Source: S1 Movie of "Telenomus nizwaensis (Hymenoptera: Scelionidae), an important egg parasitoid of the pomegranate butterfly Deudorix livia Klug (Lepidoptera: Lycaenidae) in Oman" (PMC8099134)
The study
The authors formally describe Telenomus nizwaensis, a minute wasp (body under 1 mm) that develops inside eggs of the pomegranate butterfly, Deudorix livia, in Oman. They use morphology and DNA sequences, and summarise what is known of its life history. Wasps were reared in the laboratory from butterfly eggs collected in the field.

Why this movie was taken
It accompanies the life-history part. The file has no descriptive caption; from the printed labels, it follows a wasp and one host egg. An opening title card reads "Telenomus nizwaensis within Deudorix livia egg". The view appears to be ordinary magnified colour video or stills, single panel, with no fluorescent markers and no experimental treatment. It seems edited, with text cards and many repeated frames. There is no running clock or scale bar; a label at the end says the whole process took about 100 minutes. Sex of the wasp, frame interval and microscope are not stated.

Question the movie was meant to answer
What do the wasp and the host egg do over the filmed period, and how does the egg shell change, if at all?

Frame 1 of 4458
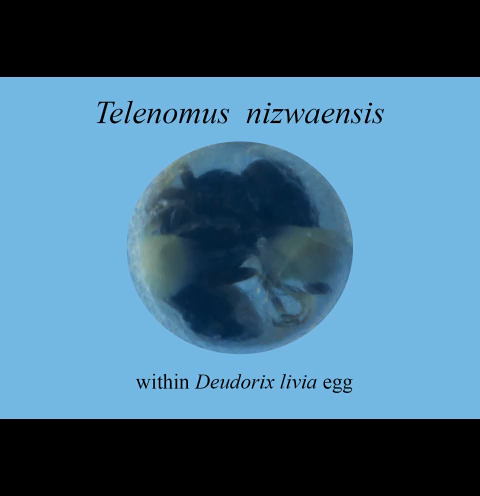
The system is a parasitoid packed inside the egg that fed it. In other *Telenomus* wasps, the female drills through the butterfly's chorion, the tough proteinaceous eggshell, and lays an egg inside. The larva eats the yolk and any embryo, then pupates within the emptied shell, which serves as both larder and pupal chamber. The adult normally leaves by cutting the chorion with its mandibles, since the shell has no ready-made door for it. The movie asks what wasp and shell do over roughly 100 minutes, with contrast coming from natural pigment and the translucency of the shell.

On this title card, the wasp has already taken over the host egg: its large, dark body nearly fills the space, and no caterpillar is recognisable. The cuticle is heavily darkened, and slender, jointed appendages lie folded beside the body, so metamorphosis is late or complete, with an advanced pupa or an adult not yet out. The pale yellowish masses beside it are probably meconium (larval waste voided before pupation) or leftover host material, though the image cannot settle this. Because this is a single cropped picture, it shows neither whether the wasp is moving nor whether the whole shell is intact.

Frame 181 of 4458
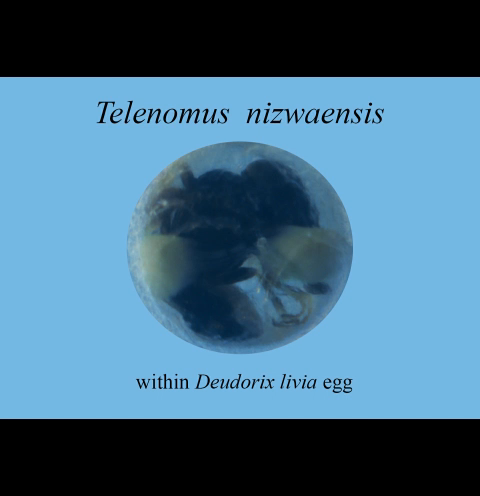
The wasp and its host egg show no biological change here: the body, folded appendages and pale masses keep the same outlines and positions, and nothing opens in the visible shell. This is still the title picture being held, so the wasp's stillness cannot be read as a resting pupa or a quiescent adult, and no part of the roughly 100-minute process can be assigned to this stretch. The stage of the wasp and the nature of the pale material remain as uncertain as before. Movement of the legs, antennae or mandibles in later footage would show that a live adult is working inside the shell.

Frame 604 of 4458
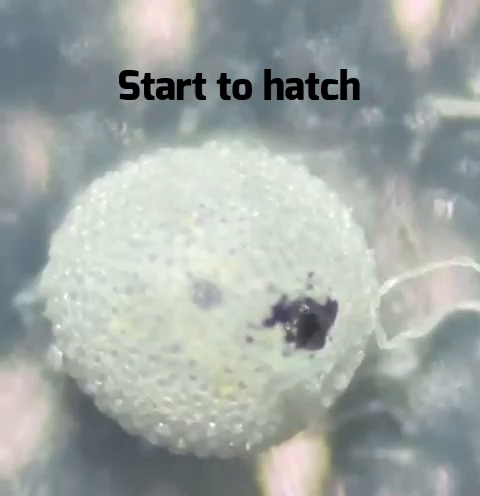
The wasp is probably alive and starting to chew its way out, because the butterfly's thick, knobbly chorion now has a ragged dark opening, with dark, glinting surfaces inside that shift while the rim stays nearly fixed. Those surfaces are probably its head and mouthparts, though individual mandibles cannot be resolved. The label says "hatch", but this would be an adult leaving its pupal chamber, not a larva leaving its own egg.

The breach already exists when this footage begins, so the first puncture is not shown, and it does not clearly widen here. Its jagged edge and small dark satellite spots suggest piecemeal biting that thins or perforates the shell, rather than a seam splitting open. The hole lies to one side of the greyish central spot, probably the micropyle, where sperm enter, so the wasp does not seem to be using that natural pore. Elsewhere the chorion keeps its shape, giving the wasp a rigid wall to work against.

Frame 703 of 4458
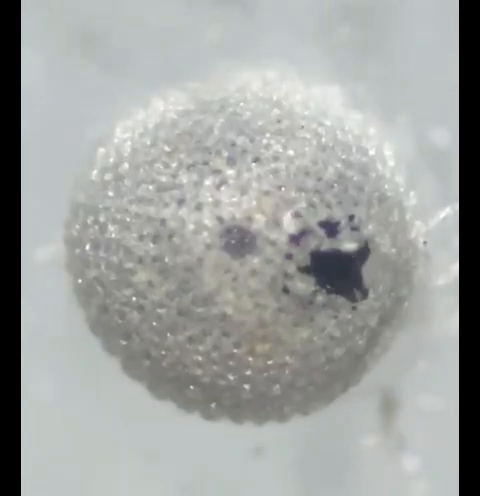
The wasp is still inside, and its work has spread to the chorion around the breach. Dark patches that were mere specks are now distinct perforations or thinned windows beside the main hole, separated by narrow pale bridges of shell. The main opening itself is little wider relative to the egg. The footage cuts to new views, but the matching micropylar spot and attached thread indicate the same egg; the elapsed time is unknown.

Within the first view, a pale wedge along the lower rim opens, narrows and opens again while the perforations and bridges beside it stay the same. Such back-and-forth change fits the dark body shifting behind the hole, probably letting the pale inner wall of the egg show past it, better than shell being bitten away. The wasp probably gnaws from inside: the thin floors of the chorion's pits could give way first, leaving thicker ridges as bridges to be cut later. The rest of the shell, including the micropyle, stays intact, so damage remains local.

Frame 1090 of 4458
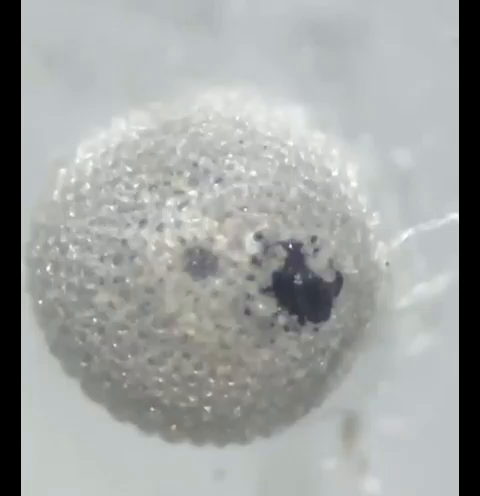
The wasp is alive and shifting about behind the breach, and it breaks through the bridge of chorion that separated the main hole from its neighbours. For most of the interval its dark body draws away from one side, exposing a smooth, pale wedge, probably the far inner wall of the emptied egg, and dark parts move back and forth across that gap. This strengthens the view that the dark filling is the wasp itself.

The pale bridge below the satellite perforations holds through all of this. Then, in unbroken footage around frames 993 to 1017, glossy cuticle presses up behind it, a dark gap cuts through it at the end nearer the micropyle, and the freed piece hangs briefly as a tongue across the opening before it is gone. A dark notch is left reaching into the perforated area. Perforations therefore come first here, and the remaining strut is severed at one end and bent aside later, probably with the mandibles, though no bite is resolved. The hole is still far narrower than the egg, and the micropyle remains intact.

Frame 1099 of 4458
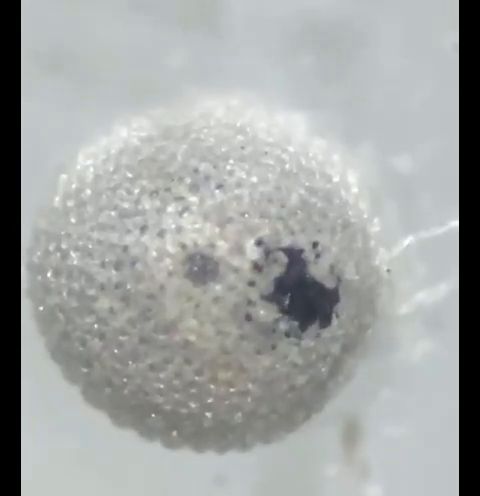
The wasp has shifted its position behind the breach without clearly enlarging it. The bright reflection on its cuticle moves from the middle of the opening toward the micropyle side, and the lower and far edges, smooth and rounded a moment ago, now look toothed. Shell cannot regrow, so these pale teeth were probably there already and hidden by a dark part of the wasp, perhaps its head or mouthparts, pressed into or over the rim, which has since drawn back. Loosened flaps of chorion springing back could look similar.

The neck-like extension toward the satellite perforations stays open, which supports real loss of the bridge there, and the remaining pale struts are still uncut. The change appears within a few frames while the whole view shifts slightly, so either a quick movement or an edit could account for it. This fits a cycle of pressing against the rim and withdrawing, but no bite is resolved.

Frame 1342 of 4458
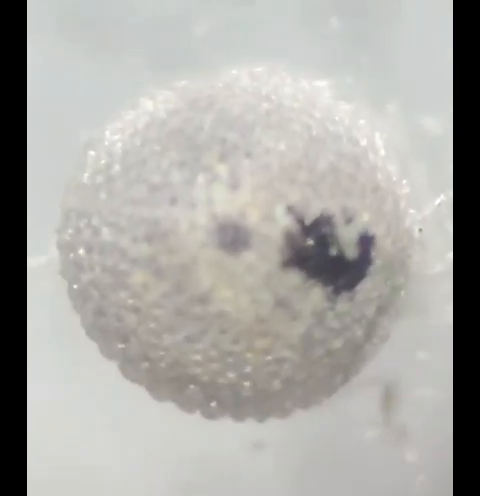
The wasp has turned its row of perforations into open exit hole, cutting away the struts on the side toward the micropyle. The small holes that lined that side are now part of one broad breach, which supports the earlier idea that the chorion is perforated first and its thicker ridges are cut afterwards. Most of this gain appears early and abruptly, probably across an edit, so the cutting rate cannot be judged.

On the far side, the opening has also extended around a pale tongue of chorion, leaving it attached at only one end. The tongue persists through the rest of the interval, so it is probably uncut shell rather than inner wall glimpsed past the body. Glints on the dark cuticle shift while the outline stays nearly constant, which fits a wasp moving behind the rim, though softer focus at the end hides any fine trimming. The hole spans only about a quarter of the egg's width, and the micropyle remains intact.

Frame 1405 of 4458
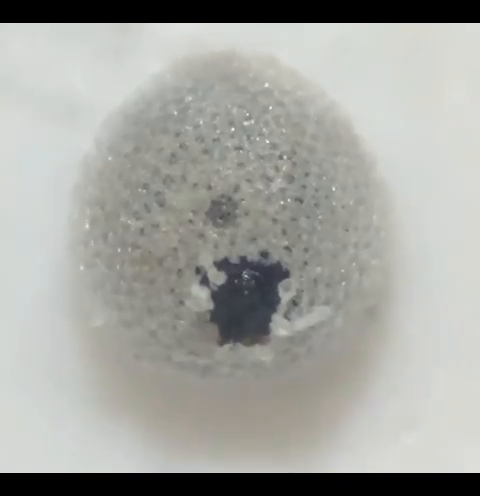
The wasp swings a partly cut strip of chorion outward and clears the middle of its exit, turning a barred breach into one open window. After a cut to a more oblique view, pale tongues and a strut still cross the hole. In that view a long strip along one side first lies across the edge, then along the rim, and finally stands out from the egg on a hinge, so the wasp is pushing or levering shell outward rather than swallowing all of it. The central tongue and strut change shape but persist, and are gone only after another apparent edit, so their removal is not shown.

A smooth, pinkish-brown patch at one corner of the opening shrinks and disappears as dark cuticle moves up behind the hole. As it is uniform and the body simply covers it, it is probably the inner shell wall seen past the wasp, as with the pale wedge earlier, although a folded appendage is possible. The scalloped rim matches the scale of the surrounding pits, supporting breakage through their thin floors. The micropyle remains intact, and its position beside the breach suggests the same egg, but the new view prevents a fair comparison of hole size.

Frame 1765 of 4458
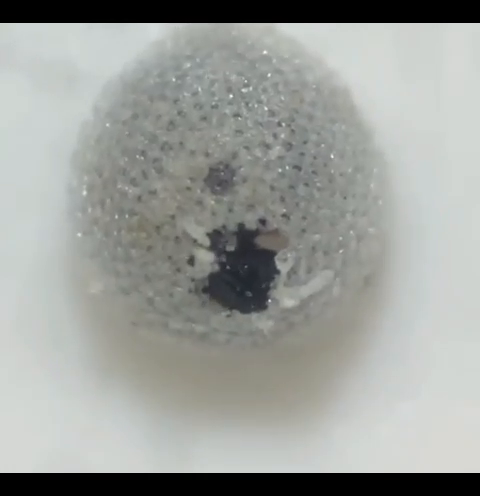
The wasp is now working the side margins of its exit, bending stubborn strips of chorion outward more than enlarging the hole. One pale tongue on the rim repeatedly changes posture, lying across the edge and then against the outer shell. It ends as a narrow strip projecting outward, with a dark gap beside its base. The strip is therefore partly cut and hinged, and is probably being pushed by the head or levered by the mandibles. The large flap on the opposite rim stays put.

On the tongue's side, lower down, a greyish margin becomes pierced by pinholes and the edge recedes slightly, again thinning before removal. The rim facing the micropyle hardly moves.

Glossy cuticle rises to the opening for a spell, then partly withdraws. A faint, fine stippling beside its highlight may be the facets of a compound eye, which would make this the head. A smooth brownish patch appears in one corner early, is covered by the dark body, and returns at the end as a soft-edged wedge when the body draws back. This is what the inner shell wall would do, so I read it as wall rather than as a loose flap or appendage. The wasp has not begun to emerge.

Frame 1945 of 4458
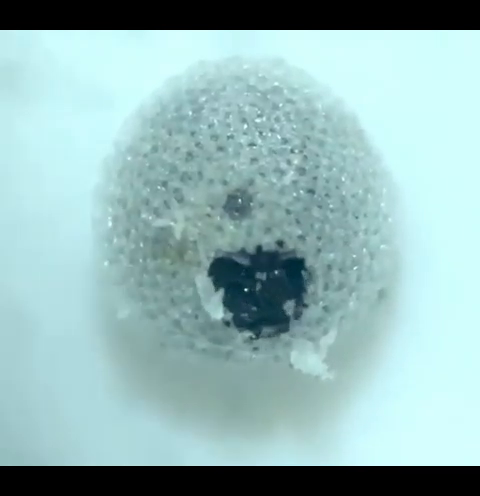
The wasp has widened its exit to roughly a third of the egg's width, from about a quarter, and now shows a compound eye behind it. Most of the widening, on the side toward the micropyle, is already present after an apparent edit, so its cutting is unseen. Midway, a fine lattice of tiny glints crosses the dark cuticle, too regular for random sculpture and fitting eye facets. It disappears within a few frames as the surface turns. The animal cutting the shell is therefore a fully formed adult with its head at the hole.

With the body drawn back, a broad, smooth beige wedge shows in the corner where the brownish patch lay. Its outline changes as the dark body moves, then it is covered, again as expected of the inner shell wall.

A pale, nearly loose piece of shell shifts along the rim farthest from the micropyle and into the opening, then is gone. Next, a strip on one side curls across the opening, shifts, and finally lies flat outside the rim, which fits biting and levering around a hinge. The wasp remains inside, presumably because the gap is still too narrow, and the micropyle is still intact.

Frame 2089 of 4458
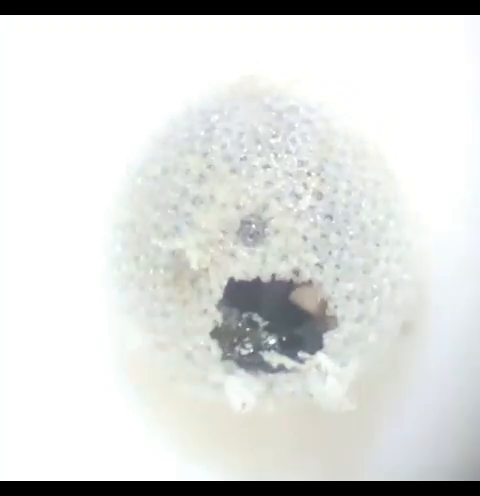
The wasp keeps bringing a compound eye to its exit, now more clearly than before, so the adult head is working right behind the chorion. A fine, regular lattice of facet glints appears on the dark cuticle near the micropyle-facing rim. The lattice changes place from view to view, so the head is turning or sliding along the opening, probably bringing the mandibles to new stretches of rim.

Meanwhile the side strip that had been laid flat outside swings back across the gap, then stands upright as a narrow hinge, with dark perforations beyond it. After an apparent edit the strip and its bridges are gone, and the exit spans nearly two-fifths of the egg's width. An additional pale flap on the far rim may be that strip, folded away.

The head has shifted again, leaving a smooth beige patch in the usual corner, still probably inner shell wall, though its rounded edge allows an appendage. The wasp remains inside.

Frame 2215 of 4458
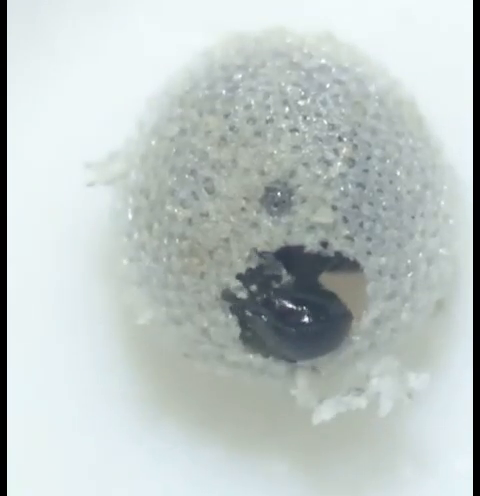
The wasp has cleared the far rim of its exit and brought a broad, rounded, glossy part of its body, probably the head, up against it. For most of the interval the chorion hardly changes: only the glint on the dark cuticle brightens, dims and shifts, so the wasp is moving without visible gain. After an apparent edit, the pale tongue that lay across the far rim is gone and that margin forms a smoother curve. A ragged cluster of shell now projects outside, probably the earlier flap pushed farther out. The exit is modestly larger, a little over two-fifths of the egg's width, but the closer view makes this approximate.

On the side opposite the beige patch, small dark gaps separated by pale fragments now line the rim, consistent with a new round of perforation before cutting. The patch itself is larger and bounded by the dark curves of the body, which strengthens the inner-wall reading over an appendage. The micropyle is intact, and the wasp remains inside.

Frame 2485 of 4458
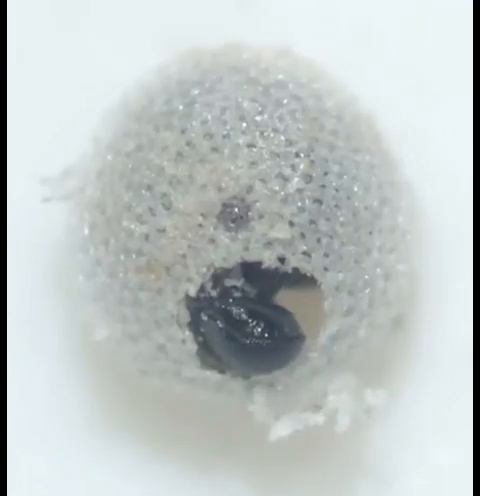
The wasp is loosening the strip it has perforated on the side opposite the beige patch, but has removed only part of it. The small gaps and pale fragments on that rim persist through most of the interval. They shift, spread and regroup each time the head dips away from the opening and comes back, so they are already weakly held. Near the end, in unbroken footage, the outermost pale pieces go and dark cuticle lies directly behind that stretch of edge, while the translucent flap and fragments toward the micropyle are still there. This supports the earlier suggestion that these gaps marked the next strip to be removed. The exit still spans a little over two-fifths of the egg's width, so the gain is a little clear passage within an outline already perforated. A lone perforation beyond the micropyle-facing rim also remains.

The wasp also turns: one smooth glint on its rounded body breaks up into scattered points and short, regular rows, vanishes when the head dips, and returns. These rows probably mark eye facets, supporting the view that the head is at the opening, although no mandible is resolved. The wasp has not begun to emerge.

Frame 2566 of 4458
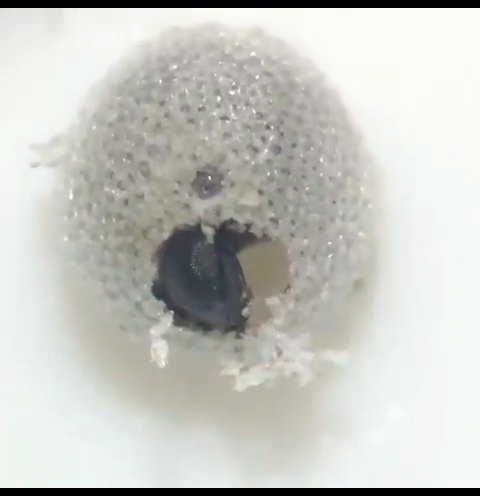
The wasp now has one compound eye squarely in the exit and is rocking its head to and fro, probably biting at the far rim on the side of the beige patch. The eye shows as a tight, regular lattice of facet glints, clearer than before, confirming that the head occupies the opening. In one posture the eye faces outward and small pale crumbs sit where the head meets that rim, next to the ragged cluster of shell outside. In the other the eye tips toward the side margin and the crumbs ride into the opening against dark cuticle. This happens about twice, so the crumbs travel with the head, and the mandibles probably lie among them, though none is resolved. The cluster is bulkier and a new flap hangs outside the rim below the eye, but both are already present after an edit, and the exit is still a little over two-fifths of the egg's width.

The head then rolls farther, bringing the eye to the middle of the opening, and dark cuticle covers a second beige gap beside the micropyle-facing rim. Beige background showing on both sides of the head strongly favours the inner shell wall over an appendage. One tongue near the intact micropyle remains uncut, and the wasp has not begun to emerge.

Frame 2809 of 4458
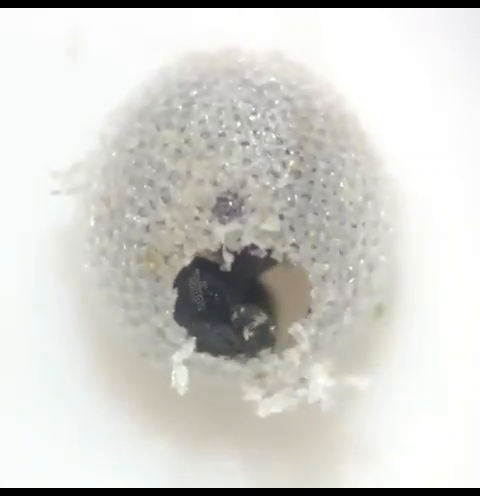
The wasp is rocking its head back and forth in the exit, a repeated cycle that looks like rim-cutting rather than a single turn. At least five times its compound eye swings from the middle of the window toward the margin opposite the beige patch and back. When the eye is central, the pale crumbs sit at the far rim by the patch; when the eye tips aside, the same side of the face rolls into view and the crumbs lie inside the opening against dark cuticle. They are probably chewed chorion held on or between the mouthparts, so each cycle would carry the mandibles to the rim and off it again. An amber, translucent structure among the crumbs, seen on several of the later inward rolls, could be a mandible or other mouthpart, but no bite is resolved.

The head also dips from the micropyle-facing rim on some cycles, exposing a beige sliver of probable inner wall. The exit outline barely changes and the tongue near the micropyle remains, so each cycle removes little that can be seen, perhaps only fine trimming at the far rim. The head still lies within the opening, and emergence has not begun.

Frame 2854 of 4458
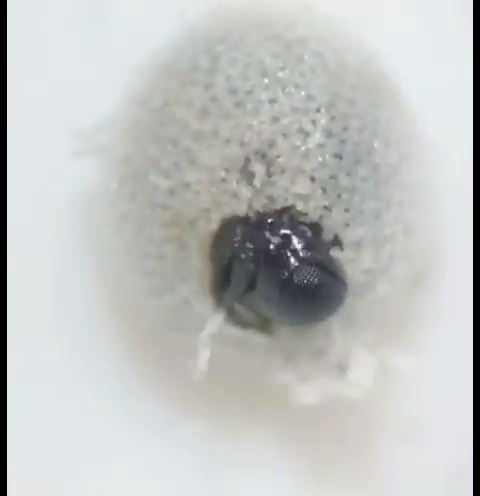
The wasp has started to force its head out: a compound eye now bulges from the exit and overlaps the outer rim where beige inner wall showed before. The advance comes across an edit, so the first push is unseen, and this may be the other eye rather than the one followed earlier. Straight, dark pieces folded beside the face are probably antennal bases or legs.

The tongue on the micropyle-facing rim no longer hangs into the opening. A pale scrap now partly covers the micropyle and could be that tongue folded outward, though local shell damage is possible.

Within the continuous view, the eye draws back slightly, exposing a brownish sliver at its edge, then bulges again. Meanwhile a small notch above the eye lengthens into a jagged gap that remains when the head returns, suggesting real tearing or cutting rather than mere exposure. The wasp is probably alternating pushes with trimming because the exit, about two-fifths of the egg's width, is a close fit. Slivers of inner wall still show beside the head, so it is not jammed against the rim all round.

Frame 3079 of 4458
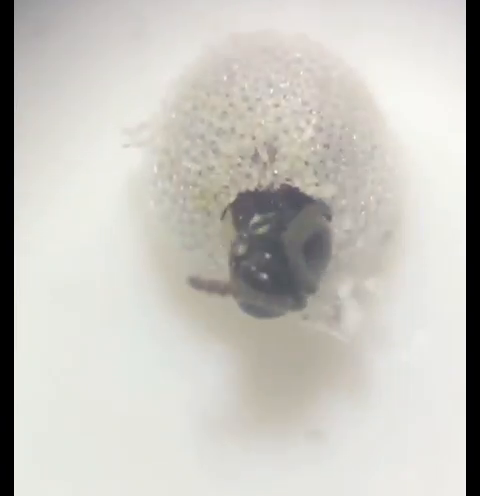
The wasp has freed part of its head and one antenna from the egg, after first enlarging the rim beside its eye. Its head swings repeatedly toward that side, each time exposing a broad crescent of inner wall opposite, then swings back. Clearance was therefore probably limiting only in some orientations, or for the body behind. After an early swing, the jagged gap above the eye is larger and a pale chorion flap hangs beside it. Both are uncovered again each time the head withdraws, so this is lasting shell damage, probably from biting or prying.

The main advance comes across an edit: dark, glossy body, mostly head, now protrudes well past the far rim, and a short, beaded appendage, most likely an antenna, reaches into open air. Freeing it would remove bulk from the exit and let the wasp sense its surroundings. A greyish curved band runs from the same low part of the face up along the eye, and is probably the second antenna, still folded back with its tip at the hole. Whether any thorax is out is unclear. Emergence is under way but incomplete.

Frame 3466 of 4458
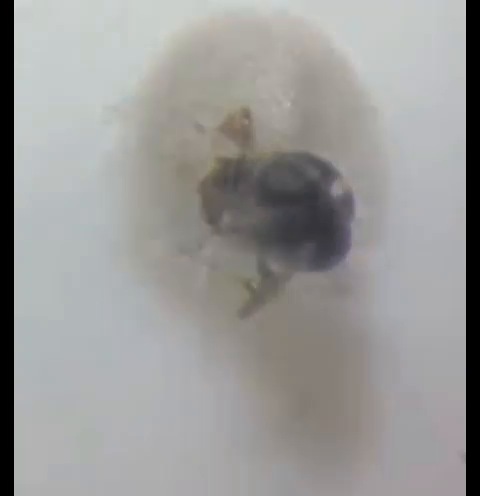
The wasp has passed its head and much of its thorax through the exit, and freed legs can now help it pull. First the head turns from side to side while one beaded antenna swings in the air. The greyish band folded along the eye then comes away as a second antenna. The head tips away from the egg, revealing a narrow neck with a smooth, domed thorax filling the hole behind.

While the thorax is still in the hole, a slender, brownish leg reaches over the rim and lies on the chorion toward the micropyle, then sweeps away. It comes before the thorax bulges past the rim, so it may find purchase for that step. More legs spread beside the thorax, and by the end one again lies on the chorion, perhaps bracing, with more of the body above the shell, which falls out of focus. How much abdomen remains inside is unclear, and no spread wings are recognisable.

While the shell stays sharp, the jagged rim and two-fifths-width hole hardly change. Cutting has apparently given way to pushing and pulling, with the flexible neck letting head and thorax pass in turn.

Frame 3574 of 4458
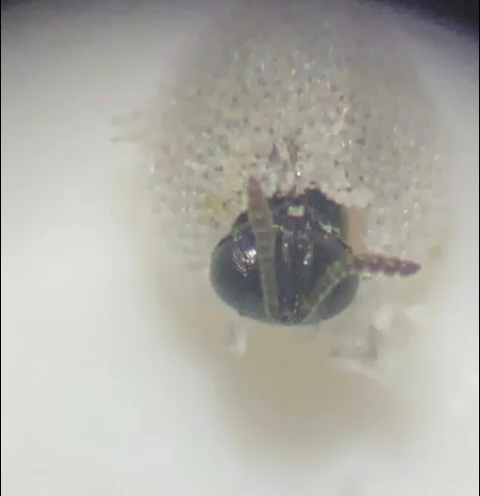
The wasp leaves the egg completely in this interval, pulling out its thorax and then its abdomen. Thin jointed legs reach onto the intact chorion near the micropyle and probably give purchase while the head and thorax swing from one side of the hole to the other, with the antennae sweeping freely. The last pull is abrupt: the thorax still fills the exit at about frame 3521, and roughly 40 frames later in unbroken footage the oval abdomen is clear of the rim.

Clear wings already lie flat over the abdomen as it comes out, their pale edges reaching its tip. They are extended, not crumpled, so they probably expanded inside the shell. The wasp then walks off the egg. The vacated hole is a broad, open oval showing smooth beige inner wall, confirming that earlier reading, and no second wasp is visible in it.

The final view, with only the head protruding, is an edit back to an earlier stage of the same egg, judging by the attached thread, so the wasp has not re-entered. Both elbowed antennae arise low on the face and are already free while the body is still held by the rim. Their thickened, beaded tips suggest a female's club, but the segments cannot be counted reliably.

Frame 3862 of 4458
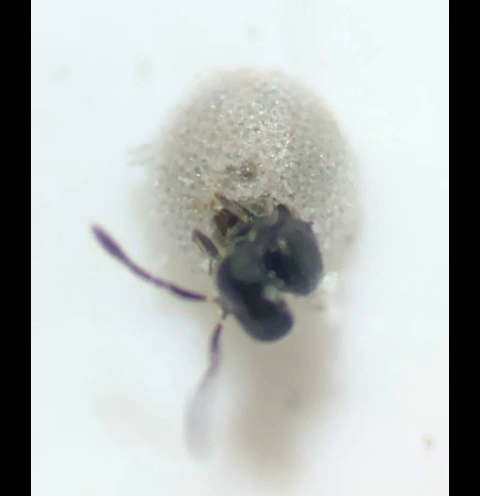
The wasp shows no biological change for almost all of this interval: the head, both antennae and the rim keep the same arrangement, so this is a held picture rather than a resting animal.

At the very end, after an edit, the same egg, recognisable by its micropylar spot and side thread, shows the wasp about halfway out, a stage before the complete exit already seen. The head is turned to one side on its narrow neck, with the thorax behind it above the rim and the abdomen probably still in the shell. Brownish folded legs are coming free at the micropyle side, where they could brace against the chorion. Both antennae are fully extended, and one has a blurred tip, as expected if it was sweeping through the air, which the antennae did at the same posture in the earlier live footage. The sharper one ends in a spindle-shaped thickening, modestly strengthening the case for a female, since *Telenomus* females have clubbed antennae and males more thread-like ones.

The egg stays rounded and the micropyle intact, so the shell is breached locally and has not collapsed.

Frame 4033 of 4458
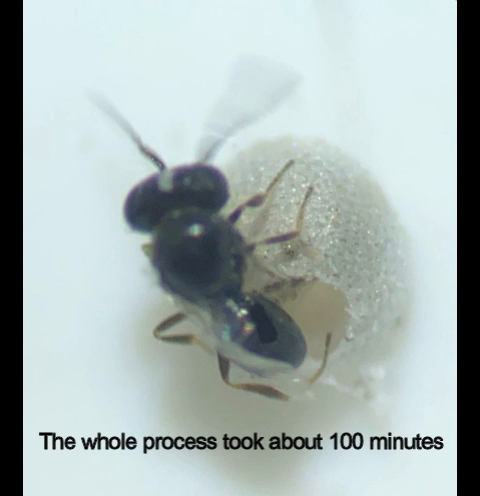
The wasp is a free, fully formed adult, shown just as it leaves the egg. The halfway-out view is held unchanged until an edit, and the new view is again a still. It closely resembles the moment, already seen in the live footage, when the abdomen had just cleared the hole, so it does not show the wasp returning to the shell. Jointed legs stand on the chorion and at the hole's rim. Clear wings lie folded over the oval abdomen, reaching its tip, extended rather than crumpled.

One antenna is smeared into a fan, which suggests rapid sweeping. In other scelionids the antennae smell and touch surroundings, so this is probably early exploration.

The head is the body's widest part, and about as wide as the vacated hole was long. This helps explain why so much trimming and turning preceded its passage. The visible shell cavity is bare and the egg stays rounded, with lasting damage confined to the exit. The label gives about 100 minutes for the process, but not its starting point, and edits prevent dividing that time between cutting and pulling out.

